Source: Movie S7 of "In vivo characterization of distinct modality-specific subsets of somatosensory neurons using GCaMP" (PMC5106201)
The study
The authors expose a lumbar (L4) dorsal root ganglion in living, anaesthetised adult mice and image the cell bodies of its sensory neurons with a confocal microscope while mechanical, cold or hot stimuli are applied to the hind paw on the same side. They also test inflammatory agents injected into the paw.

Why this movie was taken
It is the baseline recording of a before-and-after pair. The paw is stimulated with 55°C water before any prostaglandin E2 (PGE2) is injected; the partner movie is taken 10 min after PGE2. The neurons express the calcium indicator GCaMP3 (green, brighter when calcium rises; heterozygous Pirt-GCaMP3 mice). Single panel, single optical plane, 71 frames acquired at 1.54 frames per second (about 0.65 s apart, about 46 s in all); playback is accelerated. The heat is applied by transiently immersing the paw, which is out of view; the frame at which this happens is not stated. No clock or scale bar is printed in the frames.

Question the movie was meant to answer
Does the fluorescence of neurons in this field change during noxious heating of the untreated paw, and if so, in which cells, when and by how much?

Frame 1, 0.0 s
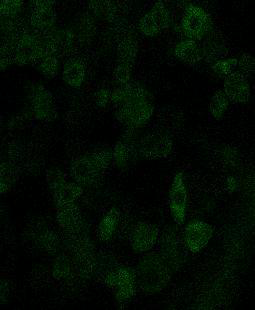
These are cell bodies of sensory neurons in a living L4 dorsal root ganglion. Each neuron has one axon that splits, one branch running to the skin, muscle or other tissue and the other to the spinal cord. In heat-sensitive nociceptors, paw heating opens channels such as TRPV1, TRPM3 and TRPA1 in the nerve endings (known from other work). The resulting spikes travel up the axon and can invade the soma, where voltage-gated calcium channels open and calcium binds GCaMP3. A brightening soma therefore reports firing that began in the distant paw. Only some neurons here should serve the paw, and fewer still should respond to 55°C. The experiment asks which ones do so before PGE2, a sensitiser that can lower nociceptor thresholds.

The neurons now look mostly at rest: somata of varied size glow faintly, and none stands out with an intense, filled signal. Several form rings around a dark centre, as expected when GCaMP3 stays in the cytoplasm and out of the nucleus. A spindle-shaped soma and a few rounded ones are modestly brighter, but one frame cannot separate higher resting calcium from more indicator or better focus. Dark gaps probably hold unlabelled glia, vessels, axons or neurons lying out of plane.

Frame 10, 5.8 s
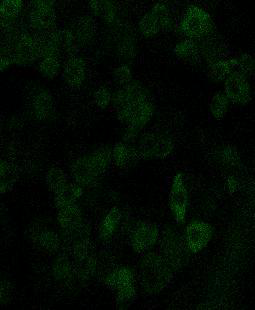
The neurons stay at rest over these 6 s: no soma shows a calcium rise that stands clear of the frame-to-frame flicker and lasts. Either the heat has not yet reached the paw, or it has not driven enough spikes into these cell bodies to register; the frames cannot tell which. Sensory neurons with healthy endings are mostly silent without a stimulus (known from other work), so this quiet fits a baseline.

The spindle-shaped neuron and its rounded neighbour remain modestly brighter than most. A calcium transient from a brief burst would probably have decayed noticeably by now, so their steadiness favours more indicator, better focus or stable resting calcium, though sustained firing is not excluded.

Dark nuclei appear and fade in several somata, including the cluster of neurons near the upper right edge, without lasting brightening. Breathing or pulse probably moves the ganglion through the optical plane, so small brightness changes here should not be read as firing.

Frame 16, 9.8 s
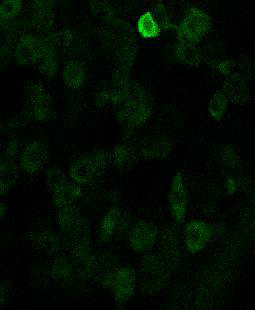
One neuron near the top of the field has started firing strongly, the first clear calcium response in this movie. Its soma was as faint as its neighbours at 8.5 s, showed a distinct cytoplasmic ring at 9.1 s, and by 9.8 s is about five times its resting level. A climb over two successive frames suggests a train of spikes, each adding calcium faster than the cell clears it. A thin process beside it, probably an axon, also becomes visible.

The soma is fairly small for this field, which suits a nociceptor, and the heat has probably just reached its endings in the paw. Without a marked immersion time, spontaneous firing or a mechanical response to handling remains possible.

Other neurons are beginning to join, much more faintly. A far-left soma that was almost invisible at rest emerges from 9.1 s, and at 9.8 s the oval neuron at the right and a neuron just above the lower-left one form brighter rings than in any earlier frame. The ganglion moved through similar depths throughout the quiet period without producing these rings, so rising calcium explains them better than focus. Several cells starting together favours a shared stimulus.

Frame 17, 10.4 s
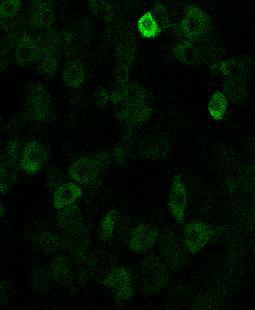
The oval neuron at the right has now clearly joined the response: its whole soma more than doubles in brightness within one frame while its outline barely changes, so rising calcium explains this better than a focus shift. The lower pole is brightest, probably where cytoplasm is thickest beside an off-centre nucleus.

The first responder holds its level, so its calcium has not yet been cleared. Even slow C fibres should cover the paw-to-ganglion distance in roughly 0.1 s, so the lag between neurons more likely reflects different thresholds, ending depths or firing rates.

Two left-hand neurons now respond as well. The lower-left one forms a clear ring around a dark nucleus, at about twice its resting signal. The far-left one reaches roughly five times its very faint resting level, brightest along its lower side. The neuron just above the lower-left cell is also about twice as bright as before. Cells brightening together across the ganglion, while most others hold steady, fit heat driving a scattered set of afferents.

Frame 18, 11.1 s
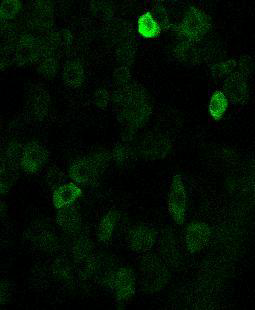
The strongest responders are still gaining calcium, so spikes are probably arriving faster than pumps and buffers can clear the calcium each one admits. The first responder is brighter and more evenly filled than at 10.4 s, so its firing probably continued or picked up again. In the oval neuron the rise has spread from the lower pole around the whole cytoplasm, leaving a dimmer central nucleus. This fits calcium entering across the soma membrane, although a small tilt or depth shift could change which part looks brightest.

The lower-left neuron's ring has brightened again to nearly three times its resting level, well outside the range that movement produced before the response, so its calcium rise is real. Its smaller signal could mean fewer spikes or less indicator. The neuron just above it also brightens further, while the far-left one eases slightly from its 10.4 s level, so the cells do not peak together.

The spindle-shaped neuron and most others do not join in, so recruitment remains selective: they may not serve the heated skin, or may not be heat-sensitive.

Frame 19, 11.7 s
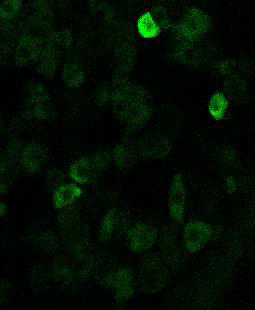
The responding neurons hold their calcium high but no longer climb clearly, so entry and clearance are probably near balance. Spikes are probably still arriving, although slow decay of both calcium and GCaMP3 could hide a brief pause. The first responder remains by far the brightest, and the oval neuron stays bright around a nucleus that now looks darker and nearer its lower-left side.

That nuclear change, together with nuclei sharpening in the spindle-shaped neuron and its rounded neighbour and small somata appearing at the right, suggests that the ganglion has moved in depth. The lower-left neuron's ring is now patchier along its lower side, probably from this shift, but it keeps nearly all its gain.

The neuron just above it is responding too: its crescent of cytoplasm is now about three times its resting brightness. The depth shift sharpens the crescent, but the same shifts during the quiet period never lifted it above rest, so the calcium behind it must have risen.

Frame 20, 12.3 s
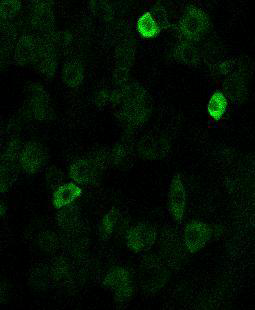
The oval neuron is gaining calcium again, so spikes are probably still reaching it faster than it can clear the calcium they admit. Its cytoplasm is brighter than at 11.7 s, most strongly along the lower pole and right side, which means the balance I suggested there was premature for this cell.

The lower-left neuron also climbs, to a brighter, complete ring at about three and a half times its resting level. Its patchiness at 11.7 s was probably movement rather than decay. The neuron just above it loses its sharp crescent to the depth shift but stays more than twice as bright as at rest, so it is still loaded with calcium. The far-left neuron remains raised as well.

The first responder is still very bright but now shows a dimmer centre. Its firing may be slowing, but sharper nuclei in unresponsive neurons, such as the large one near the top right, suggest a depth shift that could equally expose its nucleus. At least five neurons are now clearly active, and most of the field is not.

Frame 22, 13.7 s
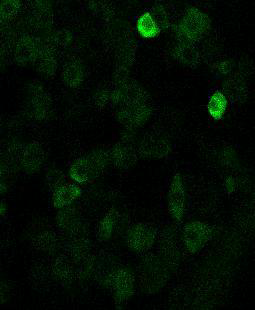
The two strongest responders are keeping their calcium high about 4 s after the first one rose, so firing has probably continued, or calcium and GCaMP3 are only slowly returning to rest. The first responder shows little sign of decay. The oval neuron peaked near 13.0 s and is about a tenth dimmer now than at 12.3 s, too small a drop to call recovery.

The lower-left neuron loses much of its ring signal over two successive frames, while its neighbour just above regains a bright crescent along its lower-left cytoplasm. The same opposite changes occurred at 11.7 s, also with a small soma appearing at the right. That repetition favours tissue moving through the optical plane, probably with breathing, as the cause of these swings. The movement rides on real responses: both cells stay at least twice their resting brightness at either depth, so each remains loaded with calcium and only the finer timing is uncertain.

A soma cut by the left edge of the field swings in the same rhythm, but it too stays well above its earlier faint level, so it has probably responded as well.

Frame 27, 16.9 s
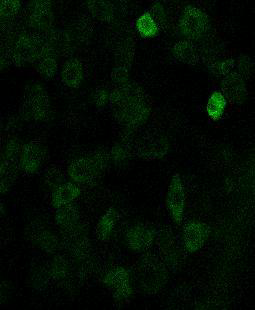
The responding neurons are now clearing calcium faster than it enters, so their firing has probably slowed or stopped. The first responder and the oval neuron fade over about 3 s, the first one unevenly, with its sharp dip at 16.9 s probably helped by movement. Both remain well above their neighbours, while unresponsive cells such as the spindle-shaped neuron hold steady, which argues against bleaching or a general loss of focus. Membrane pumps, the endoplasmic reticulum and mitochondria probably remove the calcium. Residual calcium and slow unbinding from GCaMP3 would let the glow outlast the spikes.

The lower-left neuron regains its ring at 14.3 s, then falls to less than half its peak gain. At 16.2 s the small soma at the right reappears, suggesting a depth similar to 13.7 s, yet this neuron is dimmer than it was then, so real decay adds to the movement. The neuron above it and the far-left neuron also remain raised, which makes the slow recovery common to all the responders.

The paw may have left the water, or its endings may have adapted; the frames cannot separate these.

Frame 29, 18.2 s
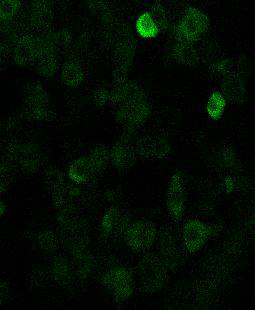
The two strongest responders now diverge. The oval neuron keeps dimming over 1.3 s, so it is probably still clearing calcium with few or no new spikes arriving. The first responder instead brightens over two successive frames, most strongly in the cytoplasm on its lower-left side, while its nucleus stays dimmer. A second burst could do this by adding calcium to what remained from the first, but the ganglion also changes depth by 18.2 s. The small soma at the right reappears, the neuron above the lower-left cell regains its crescent and the lower-left ring nearly vanishes, the same set of changes as at 11.7 and 13.7 s.

Renewed firing is therefore possible but unproven, and my reading at 16.9 s that both cells had slowed or stopped firing is safer for the oval neuron than for the first responder. The lower-left neuron's abrupt loss is mostly movement, since its ring was still clear at 17.6 s. No new neuron clearly joins.

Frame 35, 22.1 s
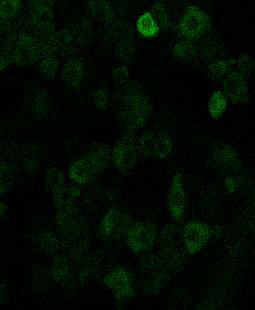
The two strongest responders keep clearing calcium, about 12 s after the first one rose, and both still outshine their neighbours. The oval neuron loses signal gradually, with its nucleus still darker than the cytoplasm through 21.4 s. GCaMP3 releases calcium well within a second at body temperature (PMC4630588), so a decline this long probably reflects slow removal of calcium from the soma, or sparse continuing spikes, more than the slow unbinding I mentioned at 16.9 s.

The first responder flickers on its way down, brighter at 19.5 and 20.8 s and dimmer at 18.9 and 20.1 s. The neuron above the lower-left cell brightens its crescent in the same frames, so the ganglion is probably shifting in depth with breathing. That weakens the second burst I considered at 18.2 s; each burst-like rise now has a mechanical explanation.

The responders recover at different rates. The lower-left neuron is back near its resting level, and the far-left one is close to it. The neuron above the lower-left cell stays about twice its resting brightness even in its dimmest frames, so it clears its calcium much more slowly than the cell touching it.

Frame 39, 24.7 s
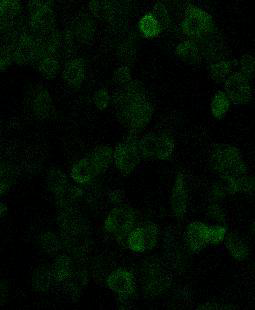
The two strongest responders are still returning toward rest, about 15 s after the first began to rise, with calcium removal probably outpacing any remaining spikes. The first responder dims mainly between 22.8 and 23.4 s, then holds; the oval neuron stays bright until 23.4 s and is dimmer by 24.1 s. Both still exceed their resting levels, so recovery is incomplete. Some of this loss is probably focus, because the tissue is moving.

At 24.7 s, a small soma below and left of the spindle-shaped neuron stands out against a larger, dim one, and a compact profile brightens beside the rounded neighbour. The latter could be another small soma or the neuron's own stem axon. They sharpen as the spindle-shaped neuron fades and the field slips slightly sideways, so movement has brought them into plane.

They may be heat responders rather than late ones. Both had glowed modestly above their resting level since about 9-12 s, when the other neurons responded, as expected of active cells lying mostly outside the optical plane. Their brightness now would then be remaining calcium, but neither was in clear focus before the response, so this stays probable at best.

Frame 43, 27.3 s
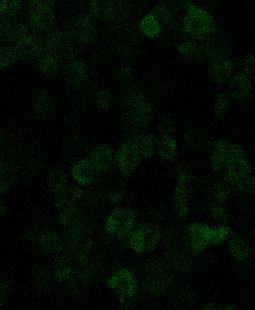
The two strongest responders are nearing rest about 18 s after the first rose, as slow calcium clearance continues with no clear sign of renewed firing. The oval neuron dims modestly through 26.7 s, then falls abruptly at 27.3 s to well below even its resting level. Nearby unresponsive somata blur and fade in that same frame, so the last drop is mostly loss of focus on top of genuine recovery. The first responder dims at 25.4 and 26.7 s but rebounds at 26.0 and 27.3 s; such quick reversals fit breathing better than spikes, and each rebound stays below its 24.7 s level.

The small soma near the spindle-shaped neuron loses its sharp peak by 25.4 s but stays modestly above its resting level while the larger cell against it dims. The compact profile beside the rounded neighbour also persists, appearing as its tapering extension. Neither shows a fresh climb that would signal late firing. Persistence at this depth could mean calcium left from the heat response, or simply that their cytoplasm is better placed in the plane.

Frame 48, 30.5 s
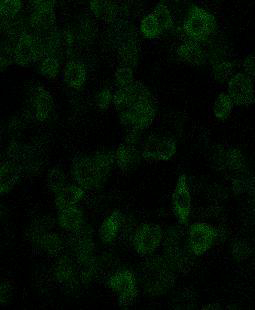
The first responder is close to rest about 20 s after it began to fire: it is now a modest cytoplasmic ring around a dark nucleus, still a little above its pre-response level but no brighter than the large unresponsive neuron beside it. The oval neuron has already returned to the level it had before the response. Calcium clearance has probably removed most of both loads, although refocusing of the tissue also helps reveal the nuclei. No neuron shows a sustained new rise, so there is no sign of a second round of recruitment.

The compact profile beside the rounded neighbour flares at 28.0 s, falls back by 28.6 s, then shrinks away by 30.5 s, leaving the neighbour as a clean ring. The strong responders took many seconds to decay, so so brief a flare suits movement better than firing, though one or a few spikes are not excluded. Because the soma did not brighten with it, an overlapping small neuron is likely, perhaps still holding calcium from the heat response.

The spindle-shaped neuron sharpens over several frames and exposes its nucleus as other outlines change, so refocusing, not late activation, probably explains its gain.

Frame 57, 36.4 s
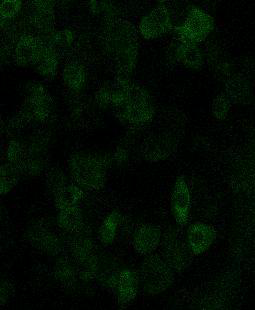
The strong responders have now cleared their calcium, about 26 s after they began to fire. The oval neuron keeps its pre-response brightness from 30.5 to 35.1 s, looking slightly brighter than its large round neighbour much as it did at rest, then weakens to a faint soma by 36.4 s. The neighbour also fades in that last frame, so the final drop is focus, not further recovery. The dimness after 27.3 s was likewise focus loss, because the cell came back only to its resting level.

The first responder took longer: it loses its remaining bright ring by 32.5 s and settles at its own resting level by about 34 s, close to the brightness of the cell pressed against it. Some residual calcium was therefore probably still present at 30.5 s.

No neuron shows a sustained new rise. The large neuron beside the first responder loses its dark nucleus while the soma below it gains one, which points to a depth change, not late firing.

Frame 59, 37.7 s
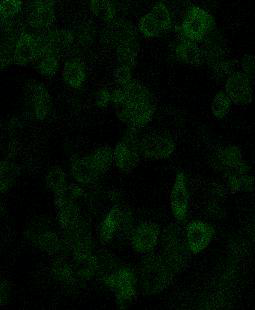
The ganglion remains at rest, with no sign of new firing; the changes over this 1.3 s fit tissue moving through the optical plane. Near the first responder, the large neuron regains its dark nucleus while the soma below it loses one, reversing the change at 36.4 s. Several dim somata, including a small one in the middle of the field and a group at the right edge, emerge together as the spindle-shaped neuron narrows and its nucleus becomes less distinct. Simultaneous firing would not explain those opposite changes.

The oval neuron again forms a modest ring around a dark nucleus, and its large round neighbour reappears with it. This supports focus loss as the cause of the oval cell's fall at 36.4 s. Its signal matches its level before the response, so it is probably resting GCaMP3 fluorescence. The first responder stays dim, near the level of the cell pressed against it, so its recovery appears to hold.

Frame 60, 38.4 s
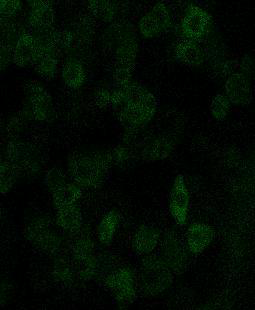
The ganglion stays at rest: no soma gains calcium in a way that stands apart from the tissue's movement, so this 0.65 s step shows no new firing. The spindle-shaped neuron broadens and shows its nucleus clearly again, while its rounded neighbour loses its dark nucleus and becomes a more evenly filled soma. The small soma in the middle of the field and the group at the right edge fade together, reversing their appearance at 37.7 s. Cells changing in opposite directions this quickly fit a return to another depth, probably with breathing. The spindle-shaped neuron's gain is therefore not evidence of late activation.

The oval neuron loses its ring and becomes a faint, filled soma. Its calcium cannot be judged from this one step, because the section through it has changed, but it shows no renewed rise. The first responder remains dim beside the cell pressed against it, so its recovery still holds.

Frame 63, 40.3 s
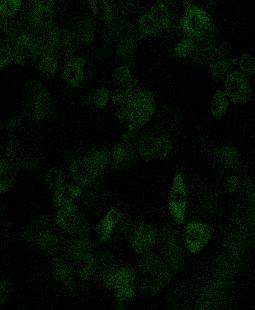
The neurons remain at rest about 30 s after the first response: over these 1.9 s no soma gains calcium in a way that lasts and stands apart from tissue movement. At 40.3 s the right-edge group and the small soma in the middle of the field return together. The rounded neighbour of the spindle-shaped neuron regains its dark nucleus over the last two frames without a clear overall gain. The same cells reappeared at 37.7 s, so the ganglion is probably cycling through similar depths, most likely with breathing.

The oval neuron shows a faint ring at 39.0 s, dims at 39.6 s and is somewhat brighter at 40.3 s, when its large round neighbour sharpens too. That shared change favours focus over renewed spikes. The first responder stays modest beside the cell pressed against it, with no second burst. None of the responders shows sustained firing after the response, although isolated spikes could be too small to detect here.

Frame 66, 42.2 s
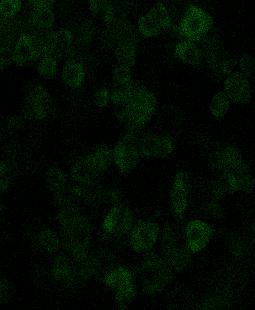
The neurons remain at rest about 32 s after the first response, and no soma gains calcium in a way that lasts. The spindle-shaped neuron keeps its signal and dark nucleus through 41.6 s, then narrows and dims within one frame. This loss is far faster than the many seconds the responders needed to clear calcium, so a depth shift explains it better. Its rounded neighbour loses its dark nucleus at 41.6 s and regains it at 42.2 s, while the next soma to the left sharpens.

In the same last frame, the bright cytoplasm of a small soma farther left stands against a broader, dim soma. This is a different pair from the one at 24.7 s. This small soma was just as bright before the response, so its signal needs no firing; the depth shift merely exposes the dim cell beside it.

The oval neuron shows a faint ring at 41.0 and 41.6 s, then a weaker filled profile as the right-edge group also fades. It and the first responder, still modest, show no renewed calcium rise.

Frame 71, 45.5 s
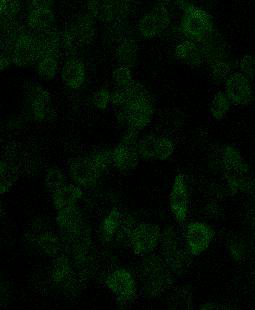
The neurons end the recording at rest, about 36 s after the first response began. The first responder and the oval neuron stay close to their pre-response brightness, with no second burst. The spindle-shaped neuron loses and regains signal and its dark nucleus between 42.9 and 44.2 s, too fast for calcium clearance here, so the ganglion is probably still moving in depth. The small soma left of the rounded cells stays modestly bright, but no brighter than before the response, so this is resting indicator rather than a weak calcium rise.

Before PGE2, then, five neurons responded clearly: the first responder, the oval neuron, the lower-left neuron, the one just above it and the far-left one. A soma cut by the field's edge probably did too, and perhaps two small cells mostly out of plane. The five began within about two seconds and took roughly 8 to 25 s to recover, probably reflecting the heat. The quiet majority may serve other tissue, lack heat sensitivity or fire too little to detect. PGE2 could reveal some of the last group.

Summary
Heat-sensitive sensory neurons carry spikes from the paw past or into their somata in the ganglion, where calcium entry brightens GCaMP3 (known from other work). For the first 8.5 s the neurons were at rest, apart from flicker as the ganglion moved through the optical plane. One fairly small neuron began to brighten at 9.1 s and far outshone all others by 9.8 s; a much fainter far-left neuron also began at 9.1 s. The oval neuron and the neuron above the lower-left one began at 9.8 s, and the lower-left neuron at 10.4 s. The first responder peaked at 11.1-11.7 s, the oval and lower-left neurons at 12.3-13.0 s, probably while calcium entry still matched clearance; then all faded. The lower-left neuron was near rest by about 18-20 s, the far-left one by about 24 s, the oval one by 30.5 s and the first responder by about 34 s. Most neurons never clearly responded, and no second burst is established. Breathing probably moves the tissue, which modulates several responses without creating them.

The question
Yes: fluorescence rises in five neurons, probably in a sixth cut by the field's edge, and possibly in two small cells mostly out of plane. Against the mean before 9.1 s, the first responder reached about 6.5 times rest, the oval neuron about 7, the far-left neuron about 5 (from a very faint start), the lower-left neuron about 3.5 and the neuron above it about 3. These are display intensities; the first responder partly saturates at its peak, and depth changes add error, so they are approximate. The neuron above the lower-left one flickers with depth, but the same depth swings before 9 s left it flat, so its rise is real. Because the immersion time is not given, heat is the probable cause, not a proven one, and latency cannot be stated. In the partner movie after PGE2, the first and oval neurons respond again along with several other somata, but the plane has shifted, so the two sets cannot be counted cell for cell.

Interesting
The neuron pressed against the first responder stays dim throughout, so activity did not visibly spread to it. The lower-left neuron and the one above it also lie side by side, yet both responded, starting within about a frame of each other. Shared skin territory or coupling could explain that pair; gap-junction coupling of satellite glia increases with inflammation (PMC4602093). Sure of the silence and of both rises, unsure of the causes. Test: compare neighbouring pairs before and after inflammation, with and without a gap-junction blocker.

The five responders began within about 1.3 s of each other, longer than conduction should explain. They may differ in threshold or ending depth. The stagger is fairly secure at 0.65 s per frame, its cause a guess. Test: ramp paw temperature with a logged thermode and repeat trials.

Recovery differed between neurons: the lower-left cell lost half its rise by about 16 s, the two strongest by about 21 s, and the cell above the lower-left one only later, about 27 s. Slow removal or continuing spikes could cause this, and a focus loss from 24 to 30 s blurs the late part. Test: record spikes and calcium together, then block mitochondrial uptake or membrane pumps in isolated neurons after a fixed spike train.

